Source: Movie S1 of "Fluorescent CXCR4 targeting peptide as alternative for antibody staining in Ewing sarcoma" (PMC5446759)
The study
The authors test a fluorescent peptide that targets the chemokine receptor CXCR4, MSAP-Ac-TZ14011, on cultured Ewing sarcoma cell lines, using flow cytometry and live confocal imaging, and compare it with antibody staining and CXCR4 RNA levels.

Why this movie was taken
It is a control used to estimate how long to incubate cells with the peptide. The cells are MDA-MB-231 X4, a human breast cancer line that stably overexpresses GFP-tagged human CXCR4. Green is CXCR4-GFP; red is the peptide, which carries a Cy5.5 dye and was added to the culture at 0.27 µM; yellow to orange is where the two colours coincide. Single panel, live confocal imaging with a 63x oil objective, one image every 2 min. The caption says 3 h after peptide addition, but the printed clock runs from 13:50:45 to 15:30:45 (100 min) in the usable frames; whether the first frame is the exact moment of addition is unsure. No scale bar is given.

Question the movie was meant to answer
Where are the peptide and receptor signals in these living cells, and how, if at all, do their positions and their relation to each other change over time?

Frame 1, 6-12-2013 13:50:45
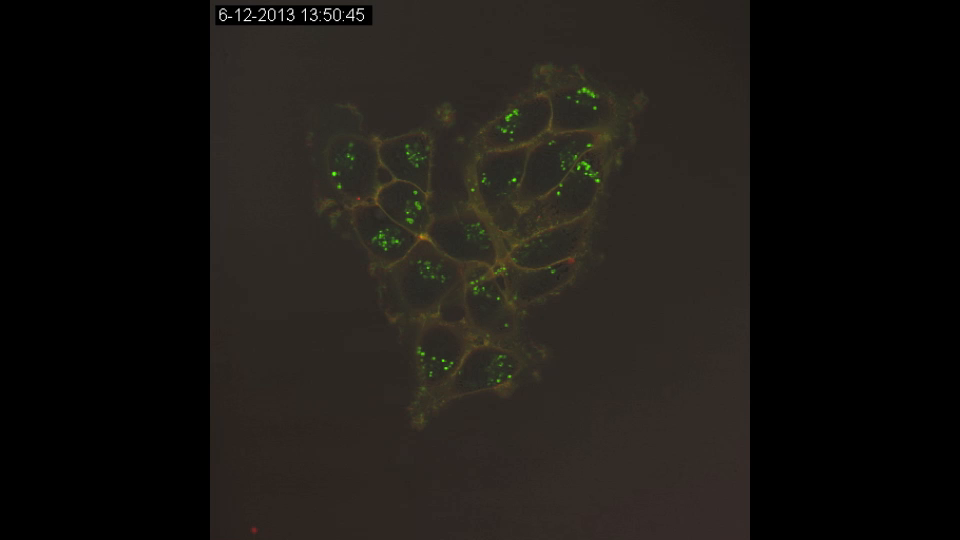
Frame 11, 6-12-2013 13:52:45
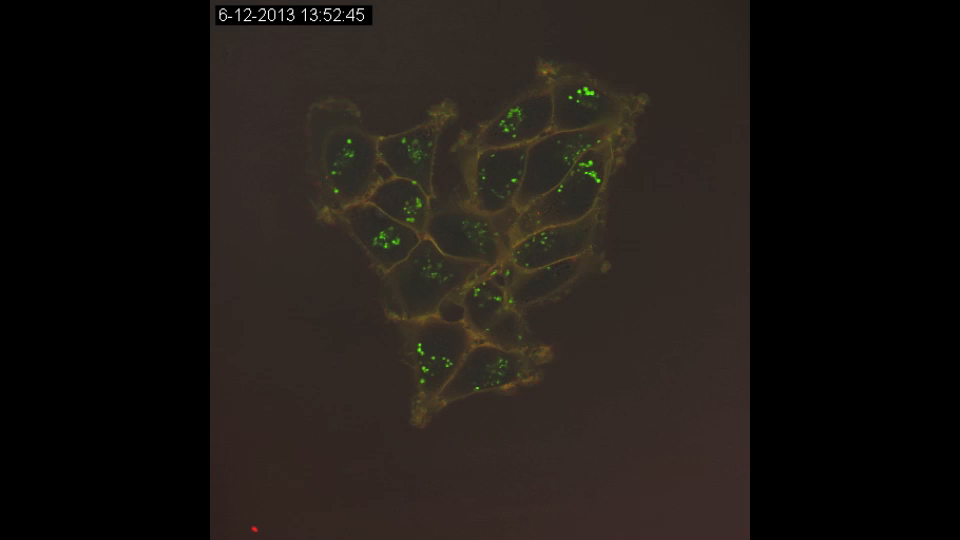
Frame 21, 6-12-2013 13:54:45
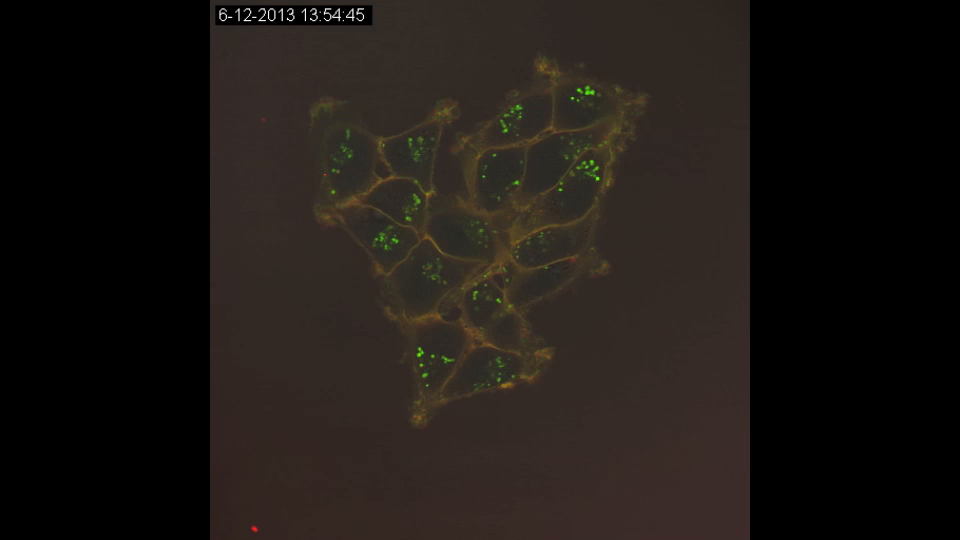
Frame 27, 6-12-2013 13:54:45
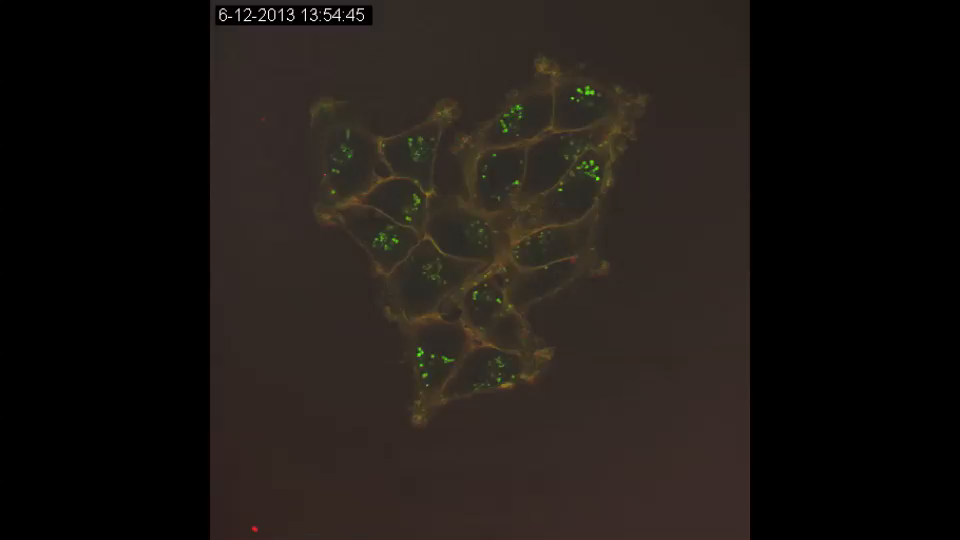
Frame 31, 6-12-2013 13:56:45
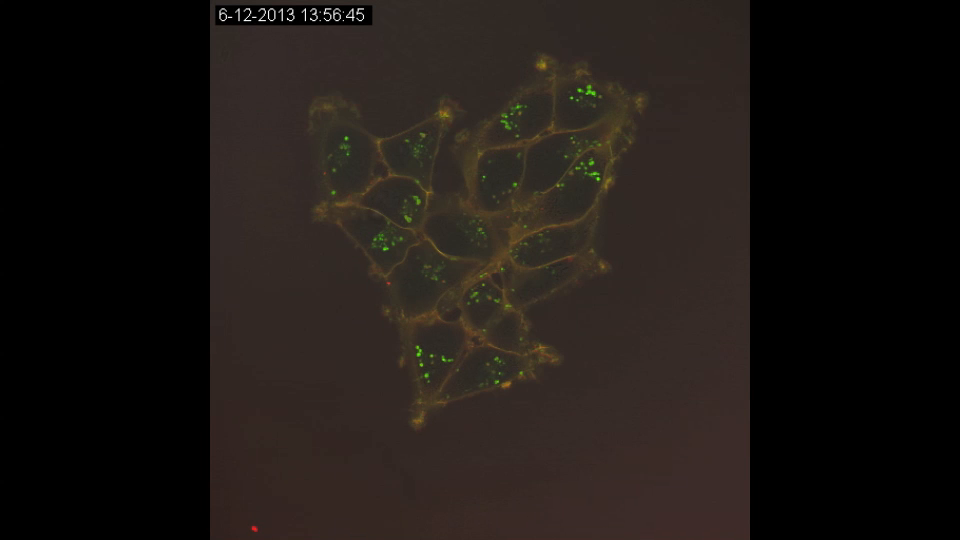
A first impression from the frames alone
A long-lived receptor store keeps its GFP for about 100 min while slowly filling with peptide, and a nearby vesicle in the same cell becomes peptide-dominated. Frames: the chain forms an unbroken track in the kymograph, starting GFP-dominated and ending with GFP and peptide about balanced. A vesicle a short distance away turns orange to red. Vesicles elsewhere reshuffle or lose GFP. Inference: one cell holds at least two receptor compartments that receive endocytosed cargo at different rates. The stable one may be a low-degradation or weakly acidic store, such as a recycling compartment or a stalled late endosome. Its identity is unknown, and a stable linear chain is unusual among these mobile vesicles.

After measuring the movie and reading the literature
Receptor stores fill with peptide at different speeds
In one cell, a group of bright receptor-filled vesicles took up an added CXCR4 peptide more slowly than a nearby vesicle over about 100 minutes, but the group lost as much green signal as the rest of the field, and slow vesicles also occur in other cells.

Cells overexpressing CXCR4-GFP begin with many green internal bodies that carry receptor but no peptide. The first reader picked one cell, in which a row of green bodies seemed to keep its receptor and fill slowly while a vesicle beside it turned red. Everything below about the row rests on one row in one cell of one movie.

Three measurements went against the claim. The row loses 43% of its green, against 44% for the rest of the field, and more than the field from 16-24 min on (35% against 22%). Slow bodies are not special to this cell: 4-10 of 74-85 other spots are still green-dominated late on, in at least 5 of about 16 other cells by eye. And the row is not a fixed line; it starts as a cluster and bunches again at 36 and 50-54 min.

What stands is a difference in filling. A green group is present at all 50 time points, and its peptide fraction climbs from 0.22 to 0.45. Peptide-free green spots read about 0.21 to the end, so this is not a general colour drift. The neighbour is redder at 46 of 46 points and reddens by gaining peptide, not by losing green. Its final colour is close to the field median: the row is the slow one. The neighbour's track is uncertain around 38-50 min.

Inside the row, the left end bead is redder than its nearest neighbour at 10 of 10 points from 16 to 34 min, but it was then sitting apart. After close contact it stays redder at 11 of 12 points (44-66 min), and then the gap narrows. This is weak evidence against rapid sharing.

The cause is untested. I favour pre-loaded endosomal or lysosomal bodies whose large old receptor pool dilutes each delivery. Greener spots do have lower peptide fractions, though that is partly built into the ratio, and they do not carry less peptide. Late colours fit two groups better than one in 10 of 10 points, which leaves two organelle classes possible, but the lower group is unstable. The idea of a weakly acidic, low-degradation store has no support.

The source paper states the bulk trend, and its Fig. 3b seems to print the same contrast without comment. CXCR4 is known in several compartments at once, and neighbouring late endocytic bodies are known to differ. This is a small new case of known heterogeneity.

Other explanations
1) Two organelle classes that receive cargo at different rates (the reader's reading), about 25%. For: chain below lone vesicle 46/46; two-group fit of f preferred 10/10 (BIC gain 19-37). Against: the lower group's mean wanders from 0.24 to 0.58, so the fit may only describe a skewed tail; no marker.
2) Bleaching or focus drift as the whole cause, about 7%. For: chain green fell 43%. Against: floor-corrected red rose to 3134, and green spots elsewhere stayed at the 0.21 floor.
3) Different vesicles passing through, or peptide bodies overlying the chain in z, about 10%. For: bunching at 36 and 50-54 min, 2 min sampling, single plane; the end bead joined from a distance. Against: mask overlap 0.58-0.94 and drift with the cell.
4) Crosstalk or colour compression, about 3%. It sets the 0.22 floor and blurs close beads, but cannot make chain and control green spots diverge.

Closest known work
Nearest: PMC5446759 (source, opened). Same cells, peptide and movie; gives the bulk trend that internal receptor becomes peptide-bound. Left as new: per-vesicle timing, one group lagging one neighbour.
PMC4065074 (opened): CXCR4 in Rab5, Rab11 and Lamp1 bodies of fetal mesenchymal cells. Same: several CXCR4 compartments. Differs: fixed cells, no filling kinetics.
PMC5026700 (opened): late endocytic bodies differ in acidity and enzyme activity, linked by kissing and fusion. Same: neighbours differ. Differs: dextran and enzyme substrates, no receptor.
PMC2262066 (opened): CXCR4 internalised without SDF-1 stays undegraded in puncta. Differs: fixed cells, no antagonist.
PMC3543428, PMC5216351 (opened): same peptide family; PMC5216351 same cell line. No vesicle kinetics in the passages read.

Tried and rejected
Chain keeps GFP better than the field: rejected (-43% v -44%; -35% v -22% from 16-24 min). Lone vesicle reddens by losing GFP: rejected. Chain unique: rejected. My first draft said touching beads differ for over 50 min: narrowed, since the early filling took place apart. My first draft said the final colours are not bimodal: withdrawn, a two-group fit is preferred 10/10, though with unstable means. 'Less peptide per chain bead' is also dropped as evidence: box sizes differed, and spots with more GFP carry slightly more peptide. Pure display artefact: rejected. Membrane bleaching estimate failed (percentile sat at background), so bleaching is uncorrected. A check gave no output and was replaced by a check. Ten searches of open papers found no report of unequal CXCR4-body filling by this peptide; that is not proof of absence.

